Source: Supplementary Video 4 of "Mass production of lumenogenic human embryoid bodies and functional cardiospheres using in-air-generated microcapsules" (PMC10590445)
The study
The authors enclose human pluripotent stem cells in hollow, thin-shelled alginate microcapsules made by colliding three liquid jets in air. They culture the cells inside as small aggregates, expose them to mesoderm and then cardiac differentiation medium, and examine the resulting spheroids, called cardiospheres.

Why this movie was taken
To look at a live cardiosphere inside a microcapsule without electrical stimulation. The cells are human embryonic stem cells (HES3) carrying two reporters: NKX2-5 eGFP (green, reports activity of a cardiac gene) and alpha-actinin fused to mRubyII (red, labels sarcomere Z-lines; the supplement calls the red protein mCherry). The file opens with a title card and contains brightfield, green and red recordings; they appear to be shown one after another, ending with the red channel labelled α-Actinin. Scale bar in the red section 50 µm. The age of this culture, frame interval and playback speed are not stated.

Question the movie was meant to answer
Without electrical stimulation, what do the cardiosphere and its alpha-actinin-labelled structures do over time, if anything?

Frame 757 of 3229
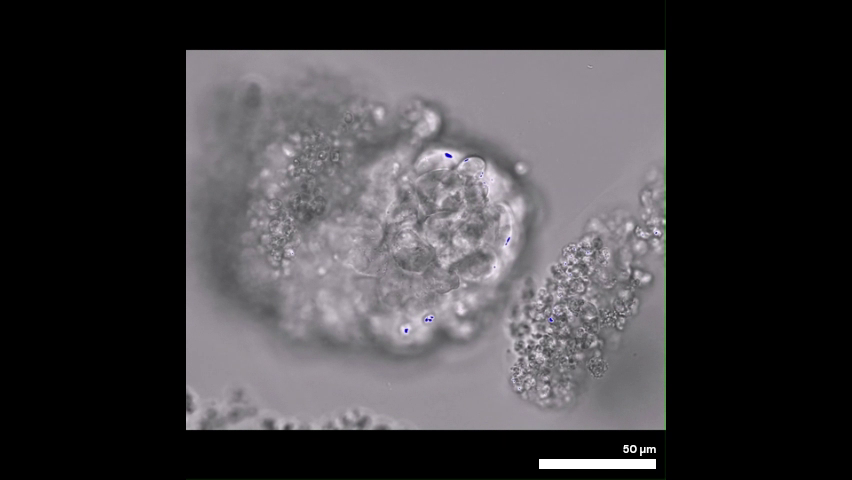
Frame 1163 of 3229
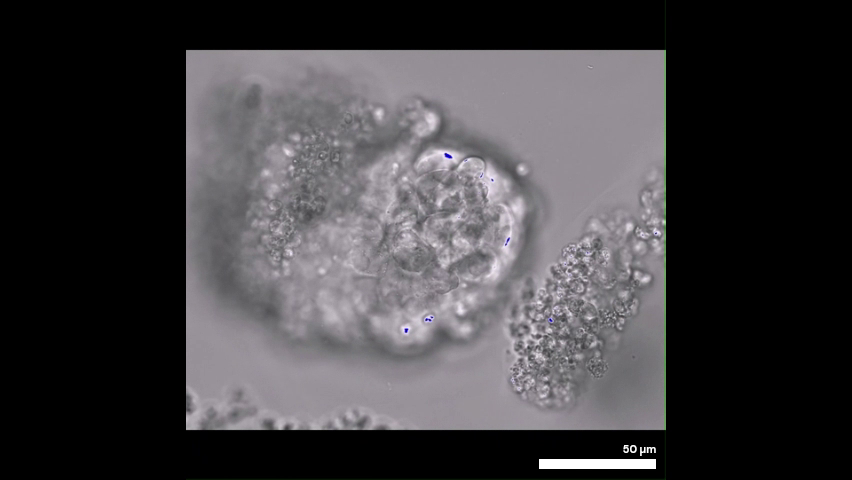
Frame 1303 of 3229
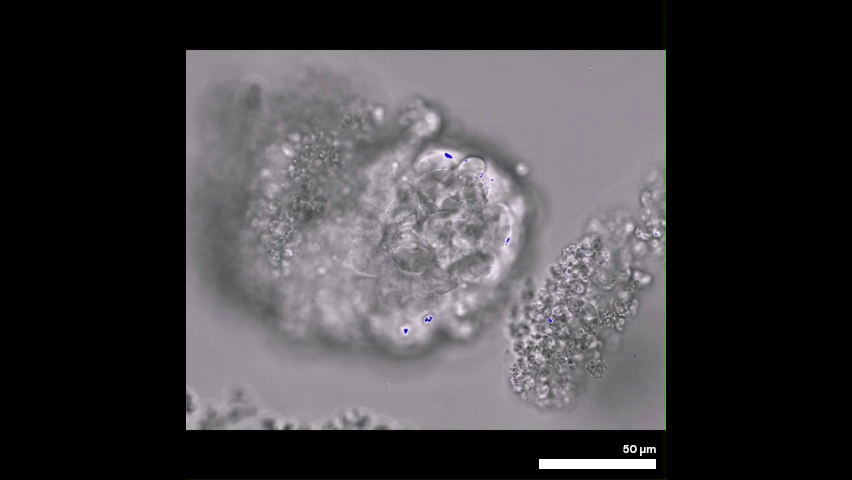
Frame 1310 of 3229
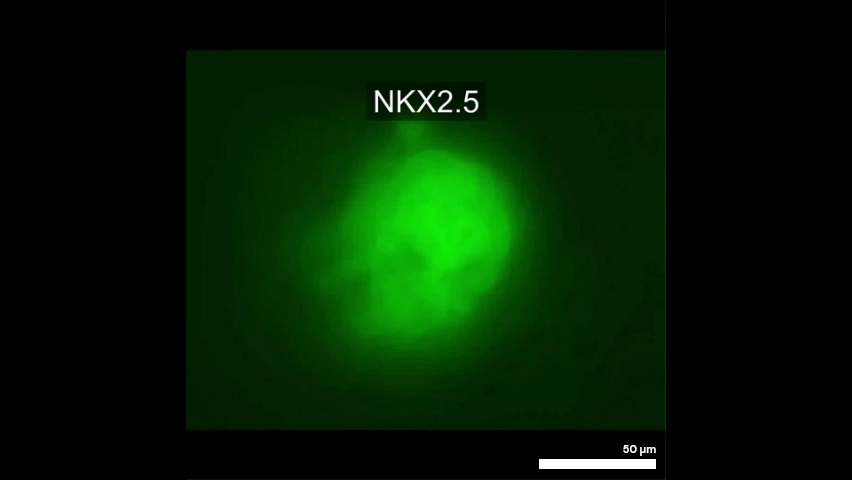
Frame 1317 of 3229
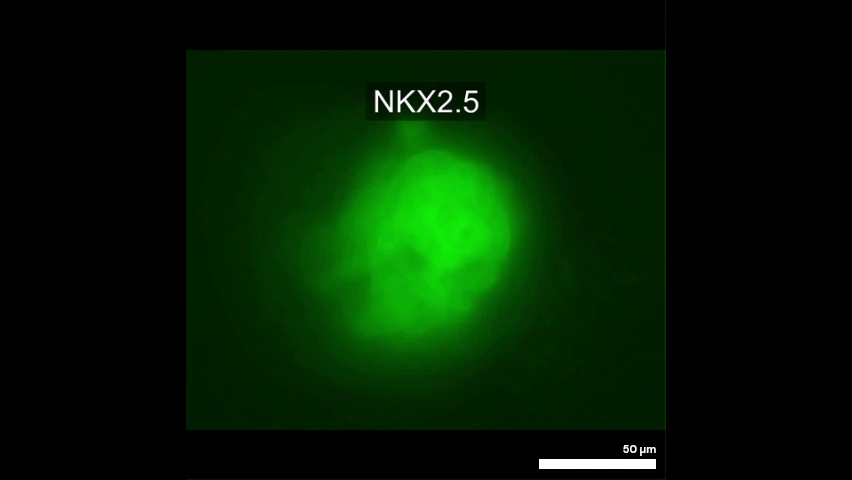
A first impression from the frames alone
Beating is about twice as fast and also more regular in the alpha-actinin recording, with the change already complete at its first interval. From the peak frames in the notes, mean intervals are about 164 frames in brightfield (n=4), 162 in NKX2-5 (n=4) and 85 in alpha-actinin (n=11). Relative scatter falls from roughly 18-20% to about 10%. The brightfield and NKX2-5 rates are almost equal, so starting fluorescence excitation did not by itself change the pace. The fast rate is present from the first interval (90 frames) and shows no ramp or decay while the label fades. Contractions still take about 20 frames, so the rests have shortened, which argues against uniformly faster playback. Inference: the pacemaking cells may have switched state through excitation light or heat, warming, or elapsed time between files. Near-2:1 exit block that has been relieved is another possibility, since the ratio is about 1.9. Peaks appear located on a 6-frame grid, and different exposure times per channel could distort the comparison.

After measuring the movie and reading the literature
Cardiosphere beats twice as fast in last clip
One small ball of human heart cells beats about twice as often in its red-fluorescence clip as in its brightfield and green clips, while each contraction lasts about equally long, so its rests appear truly shorter; the movie cannot show why.

The tests that would settle the cause (frame timestamps, exposure times, the same sphere re-imaged in randomised channel order) cannot be run on this file. What can be said concerns one cardiosphere, filmed once per channel.

Its rate does differ. All 9 measured intervals in the alpha-actinin clip (66-96 frames, mean 84) are shorter than all 8 in the brightfield and NKX2-5 clips (123-200, means 164 and 162). The fast pace is present when the red clip opens and does not drift.

Simple playback is unlikely. A doubled playback speed would halve each contraction's apparent length. Instead, red contractions are 94% or 107% as wide as brightfield ones depending on the baseline, and 106% or 120% as wide as green ones. Some of these differences are statistically detectable, so durations match only to 10-20%, but they are far from half. The rests shortened. The first reader was right on rate and rests. The claim of greater regularity does not hold up (CV 17% vs 11%, p=0.09), and an apparent faster relaxation in red reversed with another baseline.

Relief of 2:1 block fits poorly: slow intervals are spread continuously and more widely than pairs of fast ones would be, and no tissue moves midway in brightfield. Light, time and handling are inseparable here. Light excitation is not excluded, although the green clip kept the brightfield pace and bare cells on glass kept their frequency under red light in PMC10797444. The field was disturbed late in the brightfield clip, so something was moved.

Do such spheres change pace alone? One does: in Movie 3, calibrated at about 30 frames per second by its pacing, an unstimulated sphere fires after 3.3, 7.5 and 2.4 s under constant illumination. But this is 1 of 12 clear spheres. The other one in Movie 3 varies 1.25-fold, and 10 of 10 in Movie 2 vary only 1.08-1.53-fold within the clip. So twofold swings happen but are uncommon within a recording, and the gap between Movie 4's files is unknown. I rank spontaneous change between files first, at only about 35%, ahead of light (25%) and handling or warming (20%). All causes are inference.

Fig. 5k and 5m show wide, irregular unstimulated rates across spheres; Fig. 5n-r and S16 show sarcomeres without rates. No passage or figure seen compares channels. The nearest opened paper, PMC8178324, shows wide interval spread between hES clusters. What remains new is a single uncontrolled rate difference between clips, worth a controlled repeat and no stronger claim.

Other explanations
1. Red-channel excitation (phototoxicity, local heat) raised the rate (about 25%). For: change coincides with the channel; most spheres are steady within a clip. Against: no progression in 9 intervals despite the 20% fade; G, also under excitation, kept the BF pace; bare hPSC-cardiomyocytes on glass under red light kept their beating frequency (PMC10797444), at a different wavelength. Needed test (light on/off, same sphere) cannot be run.
2. Handling, focus or warming between files (about 20%). For: the whole BF field, passive debris included, shifts at about 1210-1303. Against: warming enough to double the rate should shorten contraction clearly (established knowledge); R was not clearly shorter.
3. Different capture or playback speed (about 12%). For: frame times are not stated, and widths are equal only to 10-20%. Against: a twofold speed-up would halve width unless physiology cancelled it.
4. Relief of 2:1 exit block (about 5%). For: ratio 1.94. Against: slow intervals are continuous from 123 to 200; sums of two fast intervals predict SD 12, observed 28 (0 of 20,000 resamples, assuming the pacemaker's own variability is the same in both clips); no mid-interval tissue motion in BF (largest local z 6 vs about 305 in a beat). In G local z reached 19, but in a corner tile away from the cells. Silent electrical activity cannot be tested.
The remaining few percent is for causes not listed.

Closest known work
Nearest: PMC8178324 (passages read): hES cardiomyocyte clusters have mean intervals of 0.75-3.9 s with measured CV. Same: cell type, clusters, wide rate spread. Different: spread is between clusters; the passages read show no step between recordings of one undisturbed cluster. What is left as new is only one sphere's uncontrolled twofold difference between clips.
PMC8920264 (passages read): spontaneous pacemaker relocation in 2D stem-cell cardiomyocyte cultures; possible mechanism, but about site, not a doubled rate.
PMC10797444 (passages read): red light speeds beating on a photoactive polymer, not on bare glass; different wavelength from mRubyII excitation.
PMC5570338 (passages read): dose-dependent phototoxic action potential prolongation over 20 s with a voltage dye; progressive, unlike the flat course here.
PMC6773847 (opening only, not opened): beat rate variability under drugs.

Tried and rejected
Frame-wide optical flow failed on the low-texture green clip; replaced by block displacement, which recovers the listed beats. Faster relaxation in red (time to 10%: 31.6 vs 41.4 frames) reversed with the matched baseline (33.1 vs 27.7): rejected. Greater regularity: p=0.09, not accepted. My own earlier claim that twofold spontaneous swings are ordinary: narrowed after a check, since only 1 of 12 clear spheres shows one. Movie 2 tile groups with apparent 2- to 6-fold ranges came from a shared blip near frame 751 or weak noisy traces, and 30-frame peaks in Movie 5 look like compression, so neither was counted. Late BF disturbance (1210-1303) includes passive debris: not a contraction. No identical sampled frames, but compression would hide duplicates.

